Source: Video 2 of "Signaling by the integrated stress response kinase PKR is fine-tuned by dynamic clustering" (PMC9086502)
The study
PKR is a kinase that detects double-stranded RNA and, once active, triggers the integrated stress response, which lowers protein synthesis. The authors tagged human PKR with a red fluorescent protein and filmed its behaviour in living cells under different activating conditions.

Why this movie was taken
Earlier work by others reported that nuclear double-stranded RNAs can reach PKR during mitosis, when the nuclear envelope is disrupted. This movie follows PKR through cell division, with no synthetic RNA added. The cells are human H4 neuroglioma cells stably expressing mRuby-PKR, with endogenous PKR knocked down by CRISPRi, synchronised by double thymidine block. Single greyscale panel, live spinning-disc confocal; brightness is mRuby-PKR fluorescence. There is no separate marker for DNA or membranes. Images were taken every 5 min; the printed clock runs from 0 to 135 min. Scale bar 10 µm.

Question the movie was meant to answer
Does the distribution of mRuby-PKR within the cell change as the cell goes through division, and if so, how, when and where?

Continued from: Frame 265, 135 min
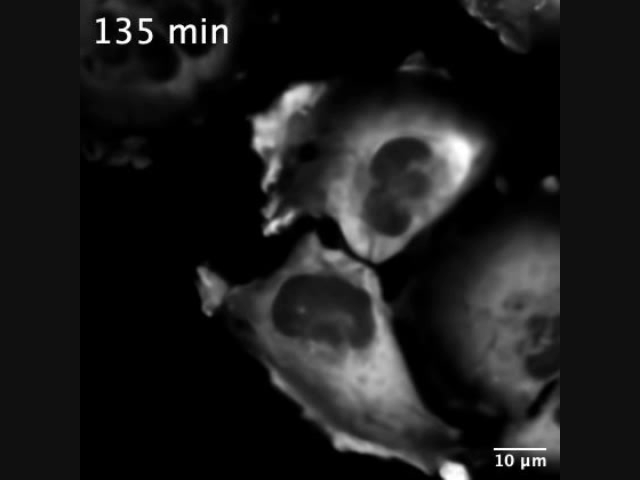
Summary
PKR is a cytoplasmic sensor of double-stranded RNA, and the nuclear envelope normally separates it from RNA made in the nucleus. From 0 to 35 min mRuby-PKR stopped at the nuclear boundary while the cell withdrew its margins and rounded up; one compact cytoplasmic spot was visible at 20 and 25 min. By 40 min the envelope had broken down and PKR filled the mitotic cell, leaving only a dim central band, probably chromosomes. PKR stayed smooth, without clear clusters, through 60 min.

The cell was furrowing at 65 min and appeared as two daughters by 70 min. Several compact foci appeared in this interval. One in the upper daughter could be followed from 75 to 85 min; none was seen at 90 min. Meanwhile the daughters re-formed nuclei that excluded PKR, clearly so in the lower daughter by 80 min. They then spread, polarised and migrated with cytoplasmic PKR and lobed nuclei until 135 min. A neighbour, only partly in view, rounded at 50 min, re-spread around a nucleus by 95 min and then also showed foci. Neither RNA nor kinase activity was visible.

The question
Yes, PKR's distribution changes, and the movie answers this clearly for one cell as regards compartment. PKR is excluded from the nucleus at 0–35 min, mixed through the cell from 40 min, and again excluded from daughter nuclei from about 75–80 min. Clustering is answered only partly. Multiple foci appear at 65–70 min, are most convincing in the cytoplasm at 75–80 min, persist in part at 85 min and are gone by 90 min, but one focal plane could miss or lose some. The partly visible neighbour supports clustering soon after division. Single spots before division, in the mother at 20–25 min and in the neighbour at 45 min, show that compact PKR signal is not exclusive to it. Earlier work reports that PKR meets nuclear inverted-Alu RNAs and is activated during mitosis (reviewed in PMC11263572). The timing fits, but the movie does not show that RNA causes the foci or that PKR is activated.

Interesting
1. Foci may track mitotic exit more than time since mixing. They appear about 25 min after mixing in the filmed cell, but 45–50 min after rounding in the neighbour, in both cases around or soon after division. Falling CDK1 activity is one possible cause. They are also weak, about 1.2–1.7 times local cytoplasm (nearly 2 in the neighbour), and fade within about 25 min, whereas poly I:C clusters in Video 1 are far more prominent and clusters remain for over an hour. Endogenous double-stranded RNA can induce PKR foci in other cells [PMC9388085]. Confidence is moderate for the timing, low for the cause. Arrest cells in metaphase, or force exit with a CDK1 inhibitor, and image z-stacks with wild-type and RNA-binding-deficient PKR.

2. Daughter nuclei are less dark relative to cytoplasm than the mother's nucleus was: about 0.30–0.40 of adjacent cytoplasm where measurable, against 0.16–0.24 before division. PKR may be trapped as envelopes reseal, and the small spot in the lower nucleus could belong to that pool or to a nucleolus, where nuclear PKR is known to concentrate [PMC3509664]. Confidence in the difference is moderate, in the cause low, because out-of-focus cytoplasm or envelope folds could contribute. Test with envelope, nucleolar and DNA markers, z-stacks and nuclear photobleaching.

3. Both daughters have lobed nuclei, and the mother probably had a side lobe. Lobed or kidney-shaped nuclei also appear in interphase H4 cells at the start of Videos 1 and 9, so the trait is probably common in this line rather than made by this division; an effect of synchronisation is less likely but not excluded. Confidence in the lobing is fairly high, in its cause low. Compare unsynchronised and parental H4 cells with lamin and histone markers.

